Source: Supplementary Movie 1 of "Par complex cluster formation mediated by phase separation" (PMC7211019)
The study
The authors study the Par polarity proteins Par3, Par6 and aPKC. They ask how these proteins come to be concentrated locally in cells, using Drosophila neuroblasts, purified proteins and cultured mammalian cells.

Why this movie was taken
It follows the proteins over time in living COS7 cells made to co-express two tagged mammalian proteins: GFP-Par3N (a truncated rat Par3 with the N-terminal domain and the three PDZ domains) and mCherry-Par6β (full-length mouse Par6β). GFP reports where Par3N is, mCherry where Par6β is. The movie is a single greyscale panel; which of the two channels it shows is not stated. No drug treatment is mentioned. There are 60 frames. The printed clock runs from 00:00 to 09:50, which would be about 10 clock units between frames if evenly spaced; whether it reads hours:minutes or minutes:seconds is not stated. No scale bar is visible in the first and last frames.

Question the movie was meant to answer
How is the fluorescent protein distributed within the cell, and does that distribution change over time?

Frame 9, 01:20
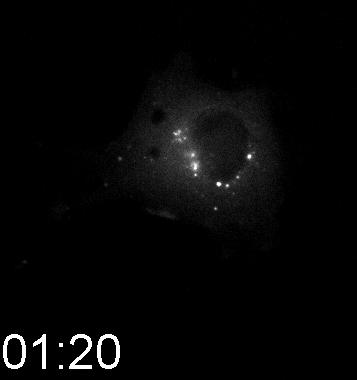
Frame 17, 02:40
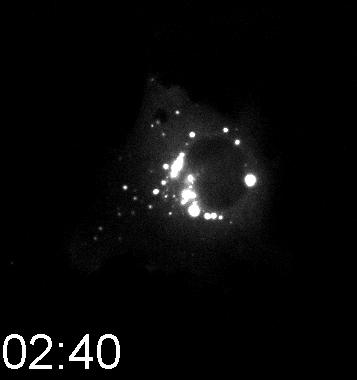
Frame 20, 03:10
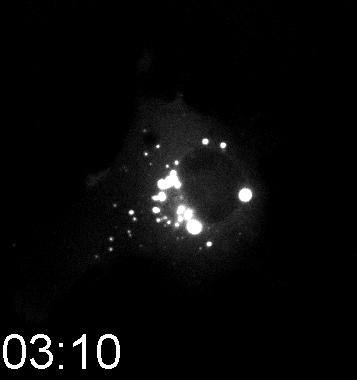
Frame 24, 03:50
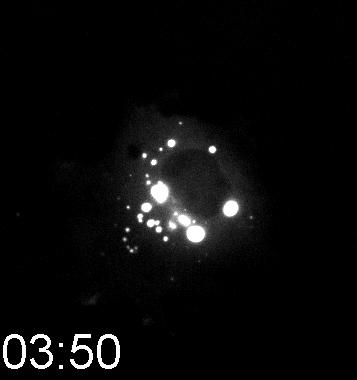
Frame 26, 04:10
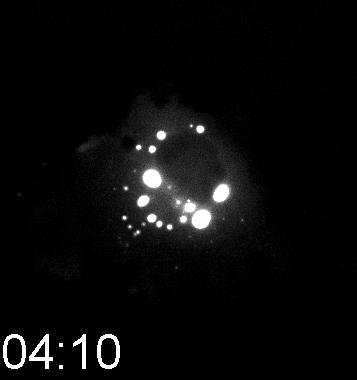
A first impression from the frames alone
A patch of tiny puncta persists between the two largest droplets without coarsening. Seen: a hazy cluster lies by the lower-left nuclear rim in early frames. From about frame 26 into the late frames, faint tiny puncta remain at the nuclear edge between the largest droplets while neighbouring puncta are absorbed. Established: small droplets beside large ones should ripen away or fuse. Inference: these puncta may be anchored on or inside a structure such as the centrosome, Golgi or clustered vesicles, be resupplied continually, or be a different solid or membrane-bound assembly. Continuity of the same site from the early cluster is likely but not proven, since droplets cross it.

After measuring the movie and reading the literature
Tiny Par specks persist beside the nucleus
In one filmed cell, tiny fluorescent specks were seen at one side of the nucleus for about four hours, without growing, while nearby droplets merged into large ones; what holds them there was not tested.

What cannot be said comes first. No organelle marker, FRAP, drug or fast imaging of the specks exists here, so what holds them is untested. They come from one cell. They do not last to frame 58, as the first reader wrote, and their link to the early haze is hidden by droplets (0 detections in frames 24-25).

What is seen: COS7 cells with Par3N and Par6beta form droplets that fuse over hours; Fig. 2c shows this very cell with times in minutes, so the clock is hours:minutes. In 26 of 26 frames from 04:10 to 08:20, compact specks lie between the two largest droplets, 54 detections in all, 38 of them at least 8 px from any droplet. In frames 31-51 the gap has 39, and equally bright regions elsewhere 3. Inverted noise peaks number 1 against 55. Specks do not widen or brighten, though 5 of 54 peaks are near saturation. Segmented droplets meanwhile drop from 22 to 4-5. Speck number declines, positions shift, and after frame 51 one detection remains in nine frames; bright test spots would have been found, dim ones not.

What may explain it: Par3N may gather at a pre-existing juxtanuclear site. In the authors' chosen stills, 2 of 4 Par6beta+Par3N cells show a greener patch beside the nucleus; in Fig. 5f tiny puncta surround it. It also appears with Par6beta-deltaPBM and Par6alpha, pairs scored at about zero puncta, so droplets are not required. Against this, the Par3N+mCherry, deltaPDZ3 and NTD-mutant cells show none. Movie 3 has a clear patch for 70 s; Movie 2 only a weak one. Nothing proves that the movie's specks are this patch. The main rival, small droplets arriving and being absorbed at the cell centre, fits the drift and decline and cannot be excluded at 10-min spacing. I put them at 0.5 and 0.35.

The paper pictures the patches without discussing them in the passages I read; in peer review the authors suggest two pools of Par3N, puncta and fibrils. PAR3, PAR6alpha and aPKC at the centrosome and in a pericentrosomal aggresome are known (PMC5021942). What is left as new is narrow: in one cell, specks that do not coarsen for about four hours beside fusing Par droplets.

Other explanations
1. Continual supply and absorption of ordinary small droplets at the cell centre, no special structure: about 0.35. For: positions shift, number falls, ends as the big droplets close in. Against: almost none caught elsewhere in frames 31-51 (3 vs 39); no growth. Ten-minute sampling cannot exclude it. 
2. Gelled or solid small assemblies that do not fuse: about 0.1. For: authors report gel-like ageing in vitro, fusion rare after 20 min. Against: other droplets in this cell keep fusing for hours; does not explain the place. 
3. Halo, noise, compression or out-of-focus droplets: about 0.05. For: saturated droplets; gap background about twice that of the distance control. Against: brightness-matched control, inverted peaks 1 vs 55, and most spots at least 8 px from droplets.

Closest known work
Nearest opened: PMC5021942 (Hook2-Par6alpha, passages read). Same: PAR3, PAR6alpha, aPKC at centrosome/pericentriolar material and in a pericentrosomal aggresome. Differs: fixed MCF7 cells, Hook2-driven, no Par droplets or time course. 
PMC7211019 (source, opened): same cell, droplet fusion, two pools; specks not discussed in passages read. 
PMC12663461 (Pcm1/Par-3, passages read): Par-3 with dynein and Pcm1 on recycling endosomes; a candidate site. Differs: zebrafish progenitors and human organoids, no condensates. 
PMC5431351, PMC1896156, PMC6555595: abstracts only. 
Chen et al., Dev Cell 2013 (Par3 on microtubules): known only as cited in the source and peer review; not opened. 
Left as new: in one cell, specks that do not grow for about four hours beside fusing Par droplets.

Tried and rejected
Noise, halo and compression: rejected by two controls (distance-matched; brightness-matched) and inverted peaks. Loss of sensitivity as the cause of absence after frame 51: rejected for spots of amplitude 80, only partly for 65 (0.77), not for 50 (0.32). Gap haze as evidence of an organelle: rejected, two droplet halos add up. Droplet convergence as evidence of a cell centre: kept only as weak, since fusion inflates it and tracking drifted. Continuity with the early cluster: not testable under bright droplets. Movie 2 as a repeat: measured, weak, not counted.

